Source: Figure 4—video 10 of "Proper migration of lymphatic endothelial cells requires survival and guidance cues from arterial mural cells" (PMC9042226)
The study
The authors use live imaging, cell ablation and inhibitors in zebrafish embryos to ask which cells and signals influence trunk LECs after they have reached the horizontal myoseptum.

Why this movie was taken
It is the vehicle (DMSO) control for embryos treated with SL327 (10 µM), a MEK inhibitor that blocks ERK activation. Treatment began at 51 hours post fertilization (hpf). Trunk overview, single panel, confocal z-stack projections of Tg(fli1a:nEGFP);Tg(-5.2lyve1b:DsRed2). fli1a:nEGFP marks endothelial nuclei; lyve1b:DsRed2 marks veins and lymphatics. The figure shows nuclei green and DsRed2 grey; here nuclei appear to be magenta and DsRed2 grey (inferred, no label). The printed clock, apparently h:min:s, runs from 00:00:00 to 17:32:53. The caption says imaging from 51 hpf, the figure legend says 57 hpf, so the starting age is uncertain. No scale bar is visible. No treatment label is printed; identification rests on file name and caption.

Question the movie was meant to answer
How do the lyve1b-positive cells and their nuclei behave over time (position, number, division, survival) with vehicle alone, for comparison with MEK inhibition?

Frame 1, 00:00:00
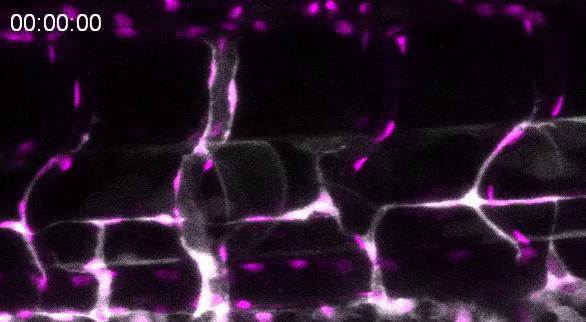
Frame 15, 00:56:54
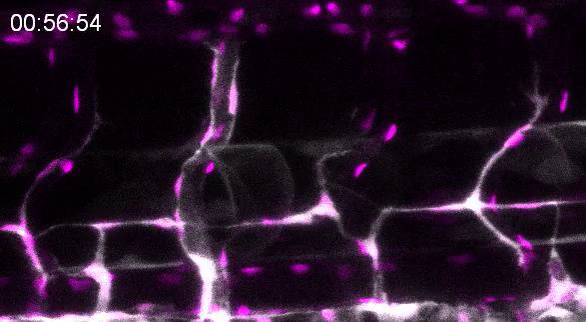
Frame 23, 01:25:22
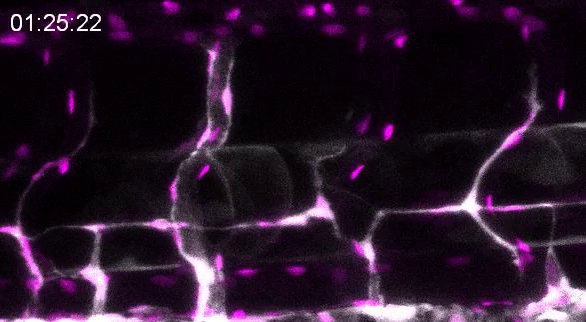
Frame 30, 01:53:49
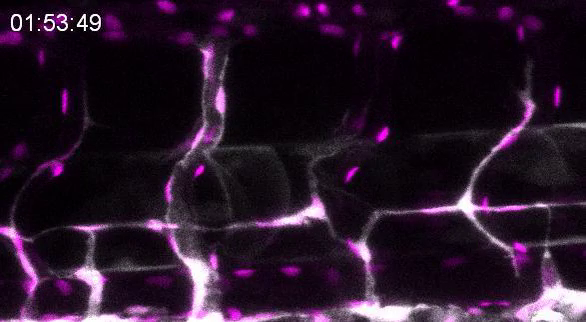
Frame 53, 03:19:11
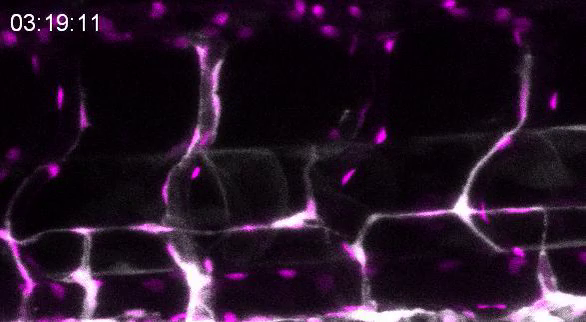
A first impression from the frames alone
A nucleus may shuttle between the venous vessel wall and the myoseptal LEC strand. Seen: a nucleus at the crossing at 00:00 slides ventrally along the vessel edge by 02:22 and stays there as a separate body to 05:13. By 05:41 it is no longer distinct there, and the nuclear signal at the crossing becomes larger and branched. The notes treat the two-part signal at the crossing as possible division or overlap. Inference: return of this same nucleus from the vessel wall would explain the extra body without division. Late in the movie, lyve1b-positive material and nuclear signal again run from the crossing down the vessel edge. If real, LEC and venous cells may still exchange or share a junction here, so vein-to-LEC separation is not one-way. A projection cannot exclude an unrelated wall nucleus lying above or below the strand.

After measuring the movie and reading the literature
Vein-edge nucleus slides past the lymphatic strand
In one embryo, one nucleus on the edge of a small vein slides down past a crossing lymphatic strand and appears to come back within about six hours, most likely along the vein wall, and the movie cannot show cells passing between vein and lymphatic.

The deciding tests cannot be run: the movie is a projection with no z-sections, lineage label or marker separating lymphatic from vein cells. What follows concerns one nucleus at one crossing in one embryo.

The movement is real. The file contains 38 distinct time points. After separating nuclear from DsRed signal and removing drift, a nucleus on the vein's left edge starts dorsal to strand level, passes it by about 1.4 h, sits some 20 px below until 4.7 h, and is no longer separate at 5.7 h, when the crossing signal is branched. The descent is roughly 15 um on an inferred scale. Four reference nuclei range over 6-14 px.

The branched signal is best read as overlap. A strand nucleus goes right across the vessel twice and returns twice. At the 3 time points when all bodies are resolved (9.0-10.0 h), an upright nucleus remains on the vessel edge. So the reader was probably right that the same nucleus returned, without needing a division.

Movement between vein and strand is not supported: no transfer is seen. It is also not excluded. The wall nucleus is fully separate at only 10 of 38 time points and merged for 8 in a row at 5.2-8.5 h. The hook at 7.1-7.6 h looks continuous. Summed nuclear signal is similar before and after the merger (265-355, then 292-354) but dips to 190-270 at 10.4-12.8 h, so it cannot by itself rule out division.

Evidence that vein-wall nuclei slide to and fro on their own is mixed. In the SL327 embryo, 2 of 2 tracked vein-wall nuclei below strand level reverse, so strand contact is not required there. That embryo is drug-treated, and in the main movie the other two tracked wall nuclei make no comparable slide. In the E3 movie, strand stubs shorten onto veins between about 1 and 3.5 h: absorption, retraction or movement behind the vein, undecided without nuclei.

The passages read do not discuss this crossing. Figure 4 and its second supplement, the figures showing this drug experiment, do not show it. The nearest paper opened reports control ISV nuclei moving about 10-15 um at nearly this stage; others describe migration in venous ISVs and sprouts that connect and detach. What is left is one modest example of a known behaviour: a vein-edge nucleus that reverses beside a separately moving strand nucleus. The cause is untested.

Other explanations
1. W enters the strand, or W and S swap places (finder's exchange reading), about 0.12. For: 8 merged time points, the hook, stub shortening in video 2. Against: an upright nucleus is on the vessel edge afterwards in 3 of 3 resolved time points.
2. W lies on the vein surface, not in its lining (LEC or another fli1a-positive cell), about 0.1. For: projection cannot tell; other wall nuclei here move less. Against: position and shape follow the edge.
3. A strand nucleus divides near 5 h, about 0.05. For: two strand nuclei are separable only from about 5.2 h; the paper counts LEC division in controls. Against: no rounded or condensed figure at 28-min sampling; strand blob already has about twice the signal of W at 2.4-4.7 h.
4. Drift, focus or repeated frames, about 0.02. Against: repeats removed, references steadier.

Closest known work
Nearest, PMC11856006 (opened in part): fli1a:nGFP nuclei in ISVs, 63-75 hpf; control nuclei mostly move about 10-15 um. Same: vessel type, near stage, size of movement. Differs: reversal and the crossing strand are not in the passages read. Left as new: only one example of a reversing slide past the strand.
PMC6294260 (opened in part): endothelial cells of venous ISVs migrate upstream. Differs: net directional movement.
PMC6737902 (opened in part): secondary sprouts connect to ISVs and lymphatic cells later disconnect. Differs: no return of a nucleus in what I read; a relevant sentence on vein ISVs was truncated.
PMC8205915 (opened in part): PCV cells connect to an ISV, then detach or remodel it into a vein. Differs: earlier stage.
PMC10900589, PMC7904002: abstracts only.

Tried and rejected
Drift or repeated frames. Late lyve1b signal as strand material entering the vein: DsRed there is the bright ventral vein segment reaching further dorsally from about 10 h; this is a reading, not a test. Signal conservation as proof against division: dropped, because the sum varies (176-373 over the movie) and dips at 10.4-12.8 h. An automatic blob tracker lost the right vISV nucleus in video 12 at 12 time points, so a kymograph was used.

